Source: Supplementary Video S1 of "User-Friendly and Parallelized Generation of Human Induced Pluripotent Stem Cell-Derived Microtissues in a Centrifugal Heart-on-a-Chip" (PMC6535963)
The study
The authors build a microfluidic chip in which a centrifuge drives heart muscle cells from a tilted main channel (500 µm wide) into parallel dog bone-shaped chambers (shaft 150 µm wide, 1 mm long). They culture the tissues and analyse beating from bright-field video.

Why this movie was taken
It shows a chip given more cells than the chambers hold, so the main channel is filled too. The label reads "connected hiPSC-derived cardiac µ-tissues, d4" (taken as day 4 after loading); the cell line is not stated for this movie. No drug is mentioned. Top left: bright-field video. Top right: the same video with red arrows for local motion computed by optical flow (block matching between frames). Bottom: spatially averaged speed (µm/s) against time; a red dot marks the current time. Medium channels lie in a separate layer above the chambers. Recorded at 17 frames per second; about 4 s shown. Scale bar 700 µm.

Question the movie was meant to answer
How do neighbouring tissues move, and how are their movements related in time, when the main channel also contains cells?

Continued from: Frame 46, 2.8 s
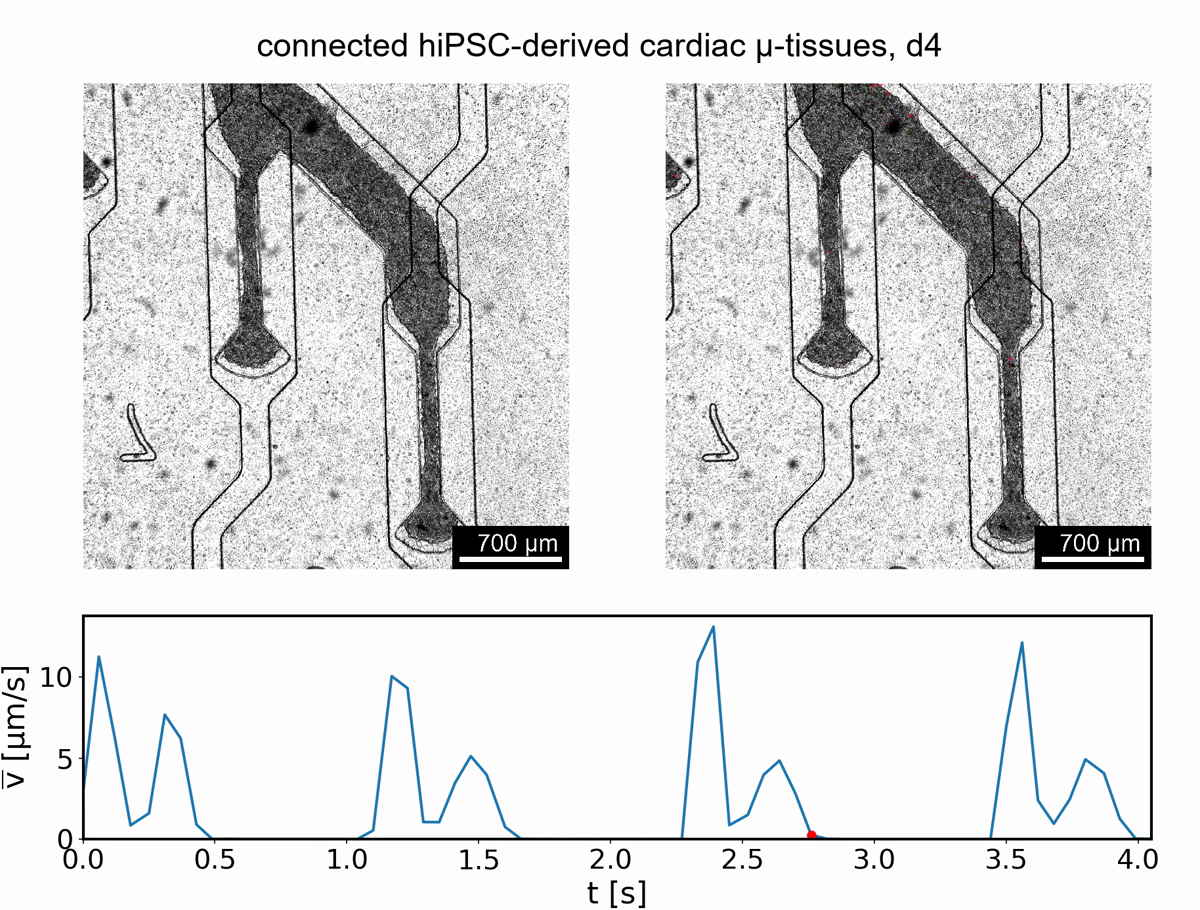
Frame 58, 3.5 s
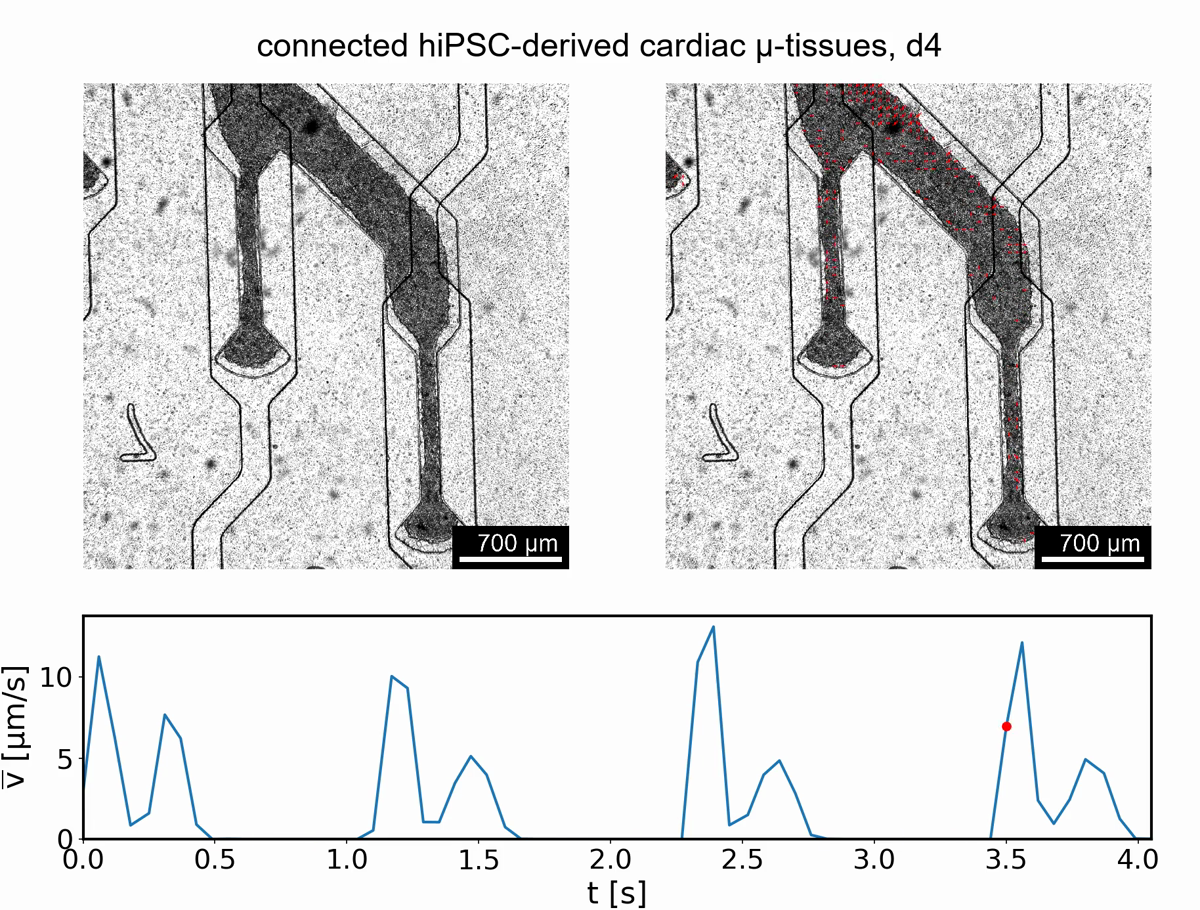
The connected tissue has rested fully and is now early in its fourth contraction, at about 7 µm/s and rising. Nothing moved detectably from about 2.8 to 3.44 s. Both shafts and the bridge have then started within one frame, and the third tissue's knob has joined only partly, with about half the motion it shows at full contraction. Beats have been coming at close to 51 per minute, which still fits one dominant spontaneous pacemaker group.

Motion is densest in the bridge near the first chamber, and the whole first shaft and its entrance already move, while most of the farther upper knob is nearly quiet. The movie's opening frame, also on a rise, looked similar, and the second beat began in the first fibre, so excitation probably reaches the first side early. However, the lower farther shaft already moves, which argues against a simple sweep outward. Thin shafts may show shortening sooner than thick tissue, and the farther knob is probably held briefly between opposing pulls from bridge and shaft.

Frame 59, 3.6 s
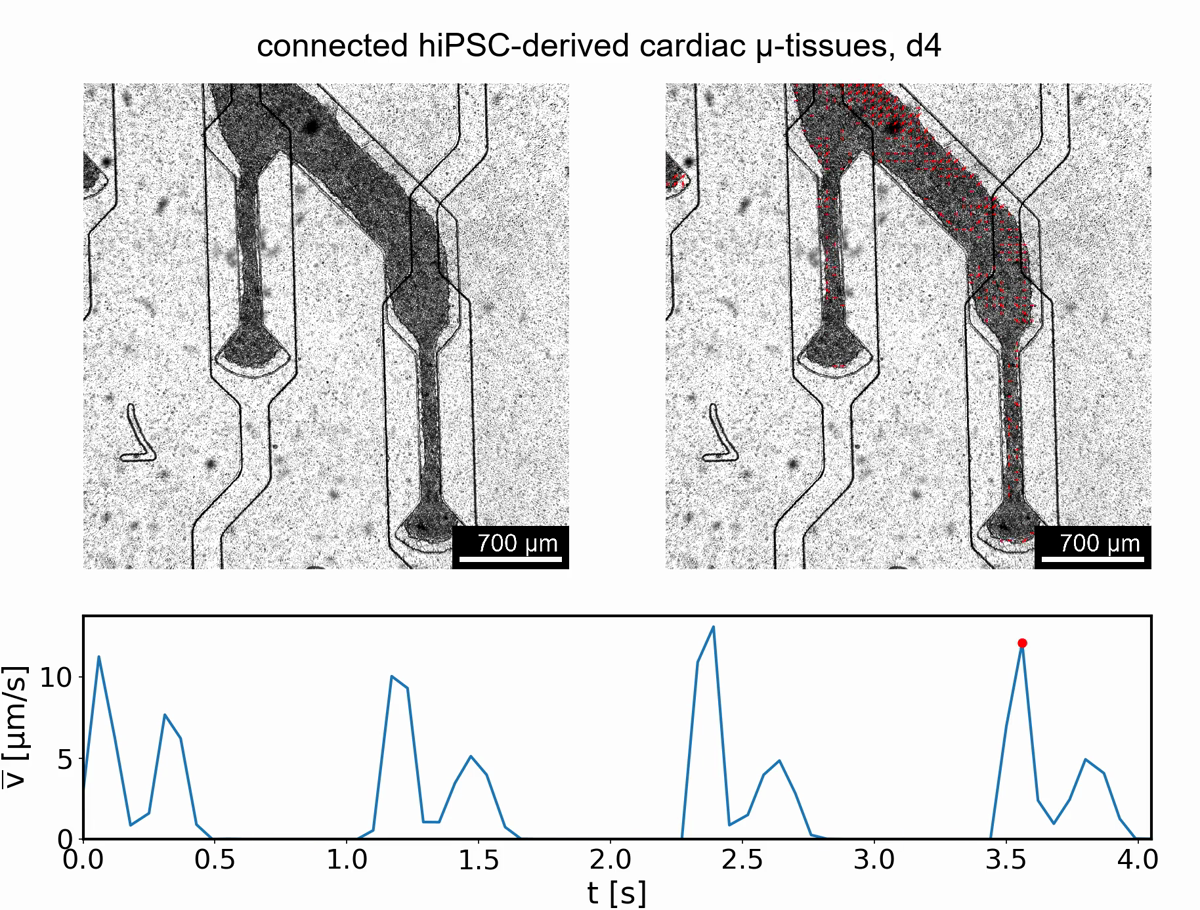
The fourth contraction has reached its fastest shortening, as mean speed has risen from about 7 to 12 µm/s. Motion has thickened in the bridge near the first chamber and spread through the farther upper knob and much of its shaft, and it has doubled in the third tissue's knob, while the first shaft, already fully engaged one frame ago, keeps moving much as before.

The farther knob thus became clearly mobile about 60 ms after the bridge. Excitation crossing that roughly 1.3 mm at several centimetres per second would need only 10 to 30 ms, so conduction alone probably does not explain the lag, though coarse sampling could exaggerate it. The knob more likely stayed put until the bridge and its own shaft no longer pulled equally: as in earlier beats, the knob is drawn toward the bridge while the upper shaft below it moves the other way.

The third tissue's knob has no such bridge beside it in view, so its late filling may reflect later excitation, or the slower loading of its own fibre.

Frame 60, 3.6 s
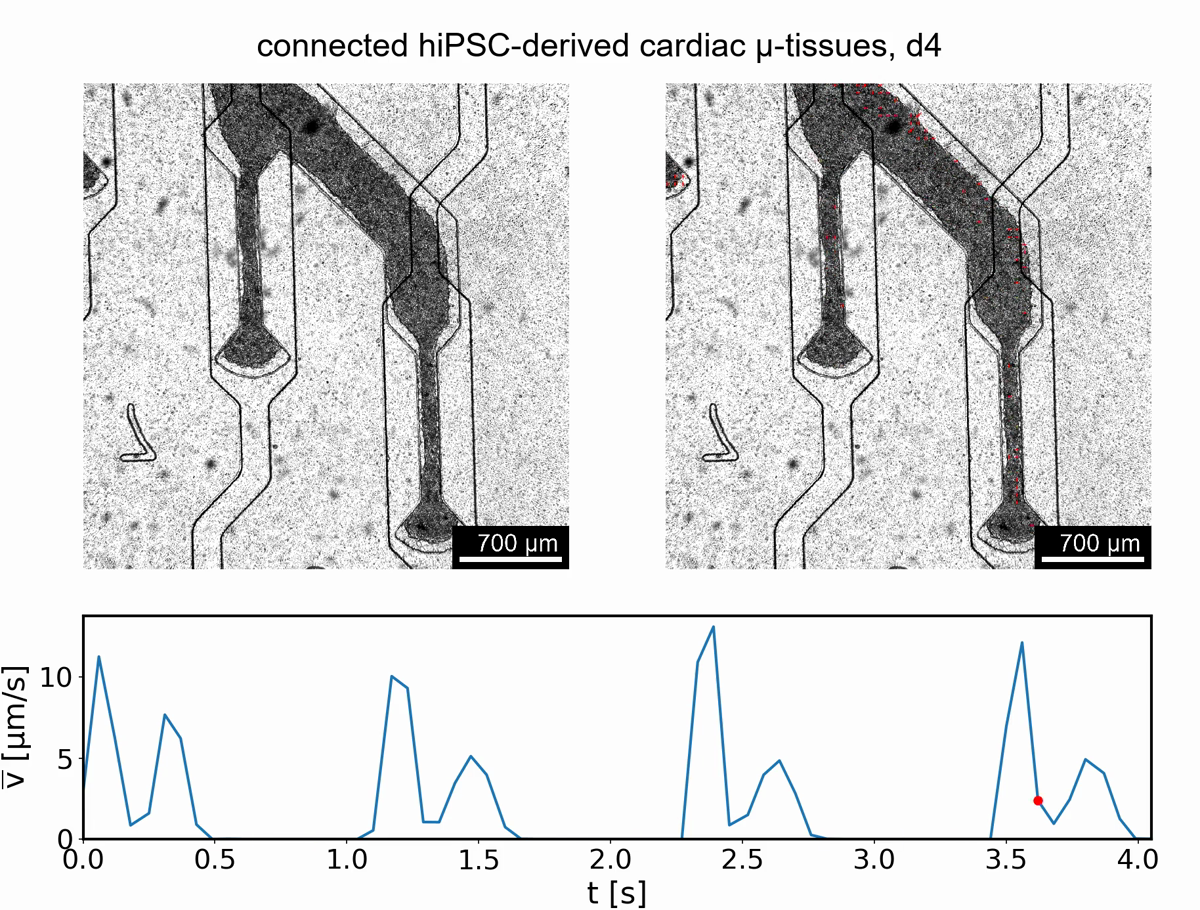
The connected tissue is braking at the end of its fourth contraction and is probably almost at its shortest. Mean speed has dropped from about 12 to 2.4 µm/s in one frame. Rising load from strained matrix and compressed tissue has probably nearly matched the cross-bridge force, so force can still be high while movement fades.

The farther upper knob has largely stopped along with most of the bridge, although it began moving about one frame later. A late start without a clearly late stop fits a knob held between opposing pulls better than delayed excitation, though regional differences in contraction length could hide a delay.

The bridge's outer margin near the first chamber is among the last parts moving, as expected of a free edge, along with the low farther shaft and the third tissue's knob. The first shaft keeps only a few vectors. Its midshaft also paused just before the bridge stopped in the first two beats, so this is probably again its own early turning point.

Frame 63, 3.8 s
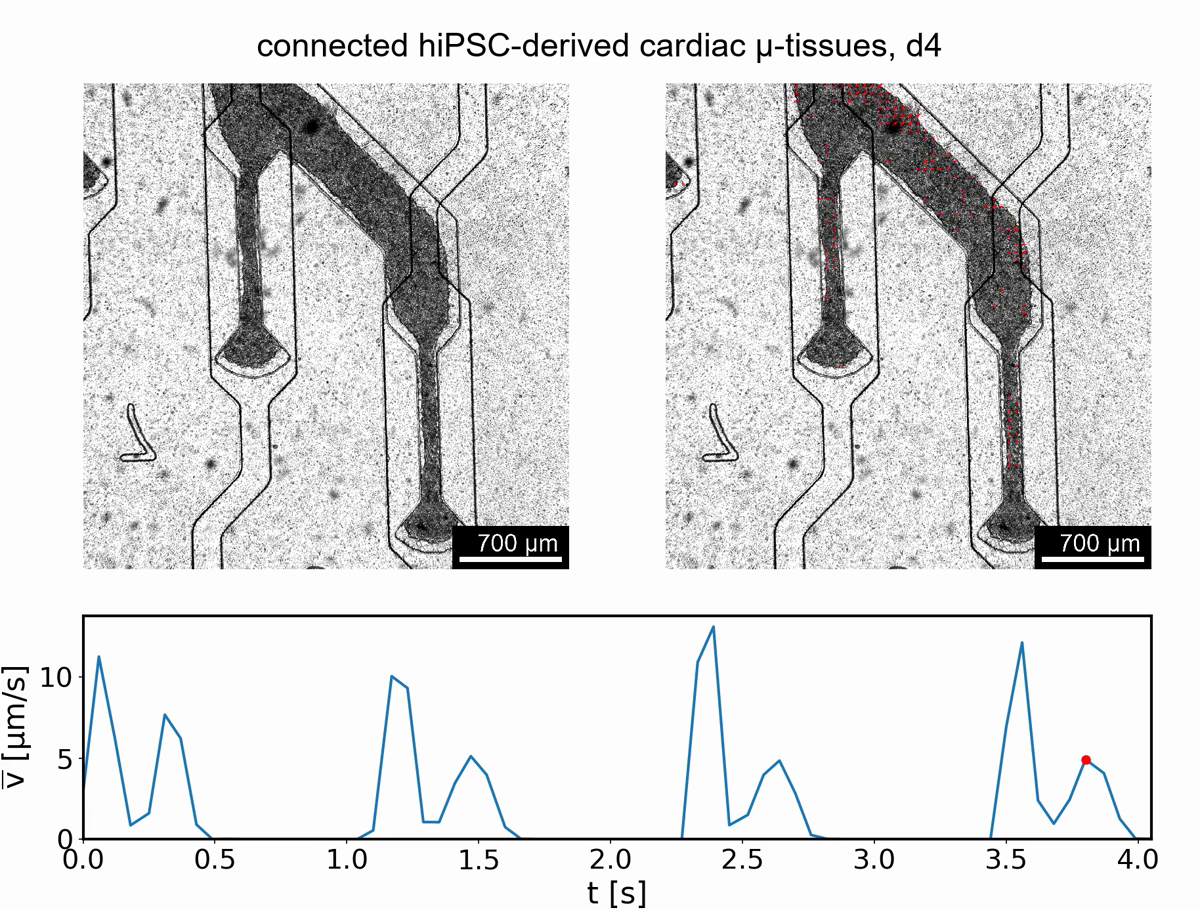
The connected tissue is now at its fastest relaxation in the fourth beat: mean speed fell to about 1 µm/s, then climbed to 2.4 and 4.9. About 0.25 s separates peak shortening from peak recoil, against 0.25 to 0.31 s in the earlier beats. Calcium removal and cross-bridge detachment probably set this steady delay.

The first midshaft again moved at the turning point and strengthened one frame later, before the bridge's outer margin near the first chamber filled with motion across its length. It is again heading toward the main channel and beyond its resting position, as expected of a segment pulled by neighbours that are still contracted. In the farther shaft, motion shifted once more from near the end knob toward midshaft, so its segments probably release in a repeatable order.

The third tissue's knob was still one frame ago, after the bridge's own pause, and now moves weakly. All four beats thus show its turnaround roughly one frame late, from delayed excitation, slower relaxation or different loading.

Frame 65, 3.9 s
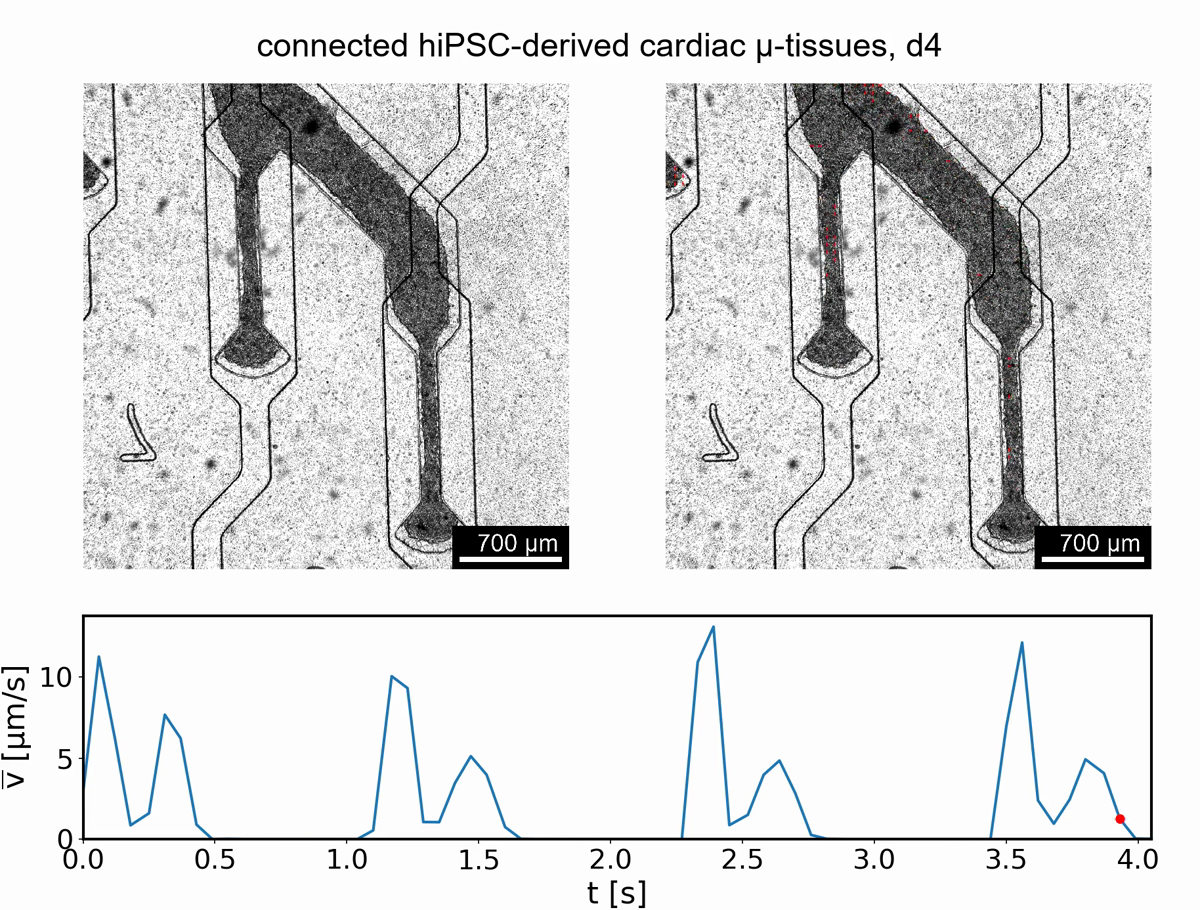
The connected tissue is finishing relaxation from its fourth beat: mean speed eased from about 5 to 4 µm/s, then fell to about 1.2. Most cross-bridges have probably released, and little strain is left to drive recoil. The bridge's outer margin near the first chamber kept springing back for one more frame, mostly across its length, then largely stopped together with the farther upper knob. The first midshaft moves again after a lull one frame ago, probably returning from beyond rest as the bridge lets go.

The third tissue's knob also keeps moving while the average dies away, as in the earlier beats, which fits its later turnaround.

Across four beats, all visible regions have contracted one for one, as expected of a living bridge that shares excitation. Passive pulling of silent fibres is unlikely, because parts of each shaft move toward one another at every contraction, instead of being stretched. How the beat passes between them is still not seen; voltage or calcium imaging, or cutting the bridge, would show whether conduction through it is required.

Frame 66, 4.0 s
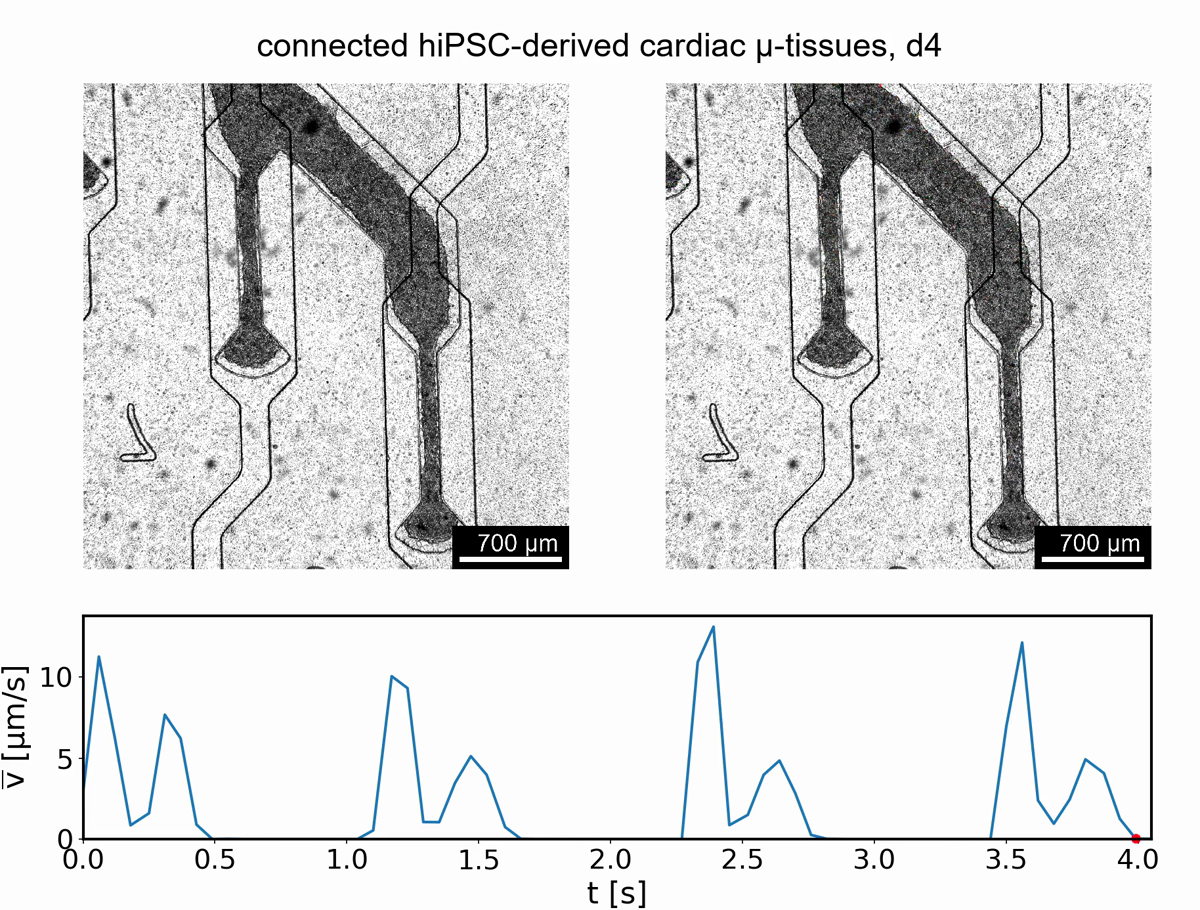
The connected tissue has finished its fourth beat and returned to rest, with mean speed down from 1.2 µm/s to almost zero. The first midshaft, the farther shaft and the third tissue's knob have now stopped too, leaving at most a trace of movement. The knob and the first midshaft stopped within the same 60 ms, so the knob's late finish is not unique to it.

Detectable motion lasted about 0.55 s, against roughly 0.5 to 0.6 s in the earlier beats. This steady duration suggests that calcium release and removal, and cross-bridge detachment, run a similar course each time. Calcium may still be falling below the motion threshold, and pacemaking cells are probably drifting toward the next action potential, which the movie ends too early to show. Neighbouring tissues thus shared four beats and the rests between them. Both fibres probably contracted actively each time, most simply because excitation is conducted through the shared tissue, though that route was not seen directly.

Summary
Human iPSC-derived heart muscle cells form a continuous tissue in which a cell-filled main channel bridges two fibres. A third tissue's knob is visible at the field's edge, but its connection is not. In cardiac muscle generally, an action potential raises calcium and myosin shortens the cells; calcium removal then lets them recoil. Gap junctions carry excitation between cells, and adhesive junctions carry force.

The movie shows four beats, with shortening fastest near 0.06, 1.2, 2.4 and 3.6 s, at 10–13 µm/s. Each time the bridge drew its outer margin inward by about 2 µm, nearly stopped, then recoiled more slowly, at 5–8 µm/s, about 0.25–0.31 s after peak shortening. The tissue rested without detectable motion at about 0.5–1.05, 1.65–2.27 and 2.8–3.44 s, and was at rest again by 4.0 s. The rate, about 51 beats per minute, suggests one spontaneous pacemaker group, which probably lies in this tissue or beyond the field.

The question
Neighbouring tissues move together. Both fibres, the bridge and the third tissue's knob took part in every beat and shared every rest, with no independent beat in any part. The movie answers clearly that they are synchronised to within about one or two frames (60–120 ms).

Small offsets exist within that window. At 1.1 s the first fibre and its entrance move before the bridge, the farther fibre or the third knob; the frames at 0.0 and 3.5 s, also on a rise, likewise favour the first side. Excitation may start there or enter there, but the lower farther shaft also moves early at 3.5 s, so a simple outward sweep is not shown.

How the beat is shared is answered in part. At each contraction the upper farther shaft moves toward its end knob while the stretch below it moves toward the bridge, and the upper first shaft moves away from the bridge. Silent fibres tugged by the bridge would be stretched instead, so both probably contract actively, most simply through conducted excitation. The route of conduction is not seen. The bridge's outer margin moves most, while the first end knob barely moves.

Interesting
The third tissue's knob turns from shortening to recoil about one frame late in all four beats: it stands still while the rest speeds up. This could mean later excitation, slower relaxation or a softer load. Confidence in the lag is moderate to high, in its cause low; calcium imaging at over 200 frames per second would separate these.

The first midshaft turns before the bridge, swings about 0.4 µm past its resting position toward the main channel while the bridge is still contracted, then returns as the bridge relaxes. This explains its movement at the turning points and again late in each beat. Recoil alone would not overshoot, so neighbouring segments probably pull on it. The pattern is moderately certain; tracking segment length alongside calcium would test the cause.

In the fourth beat the farther upper knob stays mostly quiet at 3.5 s while the bridge and its own lower shaft move, and joins one frame later. It may be held between opposing pulls, or be excited later. Confidence is low; cutting the bridge or shaft, or mapping voltage with contraction blocked by blebbistatin, would distinguish them.

